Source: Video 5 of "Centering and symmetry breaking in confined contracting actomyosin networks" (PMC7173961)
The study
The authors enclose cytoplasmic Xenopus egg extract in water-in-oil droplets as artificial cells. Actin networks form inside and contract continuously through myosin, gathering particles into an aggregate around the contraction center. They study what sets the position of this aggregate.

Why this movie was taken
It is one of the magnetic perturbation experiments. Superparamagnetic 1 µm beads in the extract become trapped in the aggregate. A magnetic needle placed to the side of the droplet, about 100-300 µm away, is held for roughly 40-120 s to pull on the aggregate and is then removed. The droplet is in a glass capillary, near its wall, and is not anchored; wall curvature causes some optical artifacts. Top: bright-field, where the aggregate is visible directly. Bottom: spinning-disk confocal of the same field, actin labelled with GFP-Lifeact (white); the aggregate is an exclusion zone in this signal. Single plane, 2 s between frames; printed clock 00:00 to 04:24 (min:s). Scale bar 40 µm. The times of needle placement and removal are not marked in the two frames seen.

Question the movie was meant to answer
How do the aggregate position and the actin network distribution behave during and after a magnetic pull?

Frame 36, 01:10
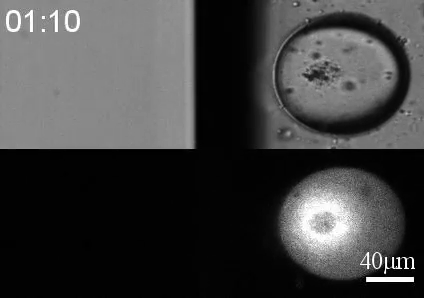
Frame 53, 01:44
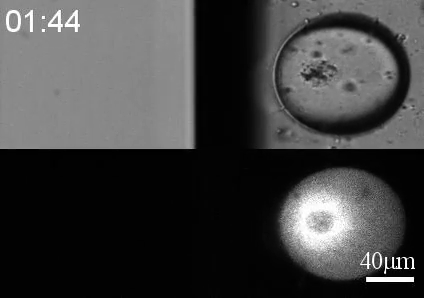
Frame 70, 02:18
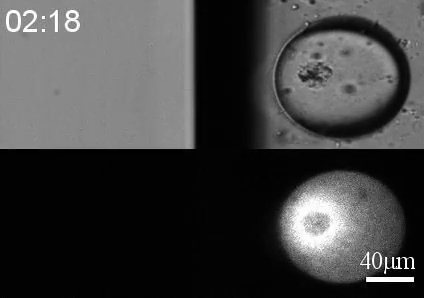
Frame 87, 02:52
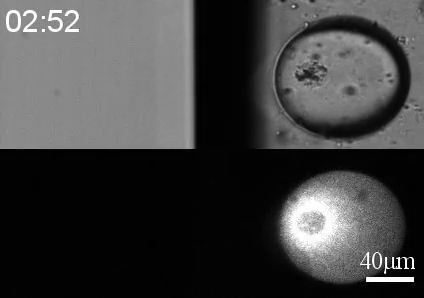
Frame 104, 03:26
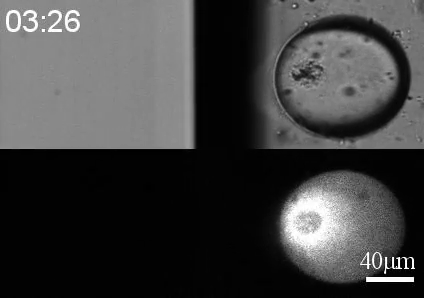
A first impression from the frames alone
A one-minute pull is followed by sustained outward migration instead of recentering. Seen: after the needle leaves the field between 01:08 and 01:10, the aggregate and its actin shell go on from about 14-17 µm to about 32 µm off center, mostly at 0.08-0.1 µm/s. Post-release travel is about as large as the travel inside the extract during the pull. The companion droplet described in the notes recentered after a larger displacement. Inference: the pull may have tipped this network from a centered to a polar contractile state, so that droplet state (age, boundary engagement) and not distance alone decides the outcome. Spontaneous symmetry breaking that happened to coincide, or weak force from a needle just out of view, are alternatives.

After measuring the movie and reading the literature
Pulled actin network keeps drifting toward droplet edge
After a magnet pulls a clump of beads and its contracting actin network off center in an artificial cell, the clump stops briefly when the magnet leaves and then keeps moving toward the nearby edge instead of returning, an outcome the authors themselves report for 5 of 31 pulled droplets.

What cannot be tested comes first. There is no mock pull, no unpulled sister droplet of known age and no inhibitor after release, so this movie cannot show that the pull caused the outcome or by what mechanism.

The contracting actin network normally holds its aggregate at the droplet center. Here a magnet pulls it toward the left wall for one minute and, once the needle leaves, it does not come back. I confirmed this in 1 of the 2 pulled droplets I could open. The actin exclusion hole lies 14.5 µm off center at release and 28.0 µm at the end; the bright-field aggregate goes from 20.9 to 35.3 µm. Three methods give a later outward speed of mostly 0.06-0.1 µm/s. The droplet is still in x, although it and some spots shift downward.

The first reader missed that motion stops at release, with a recoil of about 1 µm, and resumes after about 20 s by two methods and up to 50 s by a third. That argues against a magnet still tugging. Tempting as it is to call this a wait for wall attachment, Video 4 also stops before it recenters, so a general reorganization lag is simpler.

Video 4 was carried further, about 27 µm, and recentered, so displacement alone does not decide. Wall engagement is a plausible cause, but my test was not decisive: near-wall actin at matched distance is higher in Video 5 at 39-43 µm, yet equal in the two at 36-39 µm. Unpulled droplets also polarize (Video 3), though droplets of this size are mostly centered, which makes chance less likely.

The finding is the stated purpose of the movie. The caption says the aggregate 'continued moving in the same direction'; the text counts 5 of 31 pulled droplets; Fig. 3 supplement 2 plots three and shows stills of this one. The authors explain it with a stochastic boundary clutch and argue that distance alone cannot be the rule. That is in substance the first reader's inference; droplet age as the deciding factor remains untested for pulled droplets. PMC7295813, which I opened in part, shows actomyosin bridges pulling clusters to the edge of extract droplets, with return after cutting and later re-migration.

The observation is real, already reported and already explained by its authors. The only unreported detail is the brief stop in one polarizing droplet, and it is probably ordinary.

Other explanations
1. Spontaneous symmetry breaking that coincided. For: the centered state is metastable and unpulled droplets polarize. Against: pull direction, timing, droplet size, and 5 of 31 within minutes; no mock-pull rate is given. About 15%. It would use the same boundary machinery.
2. Weak centering from slow contraction. For: interphase extract gives more polar large droplets and slow recentering. Against: even the I-phase average moves inward. Contraction rate of this droplet was not measured. About 12%.
3. Residual magnetic force. For: needle distance after leaving the field is unknown. Against: motion stops and recoils at release and only later resumes; Video 4, same procedure, recenters. About 5%.
4. Droplet drift, rolling or optics. For: some background spots move 7-10 px downward. Against: no shared leftward motion; both channels agree. About 3%.

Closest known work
PMC7173961 (opened): same movie, same result, counted, plotted and modelled. A reorganization phase after release is described for recentering droplets; the stop in polarizing droplets is not mentioned in the passages read.
PMC7295813 (opened, passages): Xenopus extract droplets; cluster position depends on size; actomyosin bridges pull clusters to the edge; cutting a bridge sends the cluster back, and several minutes later it moves out again. Same tug-of-war; differs in laser cutting instead of a magnetic pull.
PMC7349012 (listing only, not opened): cortices in droplets, different system.
Left as new: only the short stop before the outward run, in one droplet.

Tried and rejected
The first hole tracker jumped after about 246 s; fits spanning that were discarded. Left/right actin ratio around the aggregate: the Video 4 tracker slipped after about 280 s, not used. Rising near-edge actin as proof of wall engagement: dropped, because at 36-39 µm from the wall Videos 4 and 5 give the same ratio. Stop as a clutch waiting time: not supported, as Video 4 stops too. Spot tracks with low correlation or overlapping the aggregate were not used as drift controls. One correlation script failed on a software argument and was rerun. Matching Video 5 to a published curve failed. Two further searches found nothing closer.

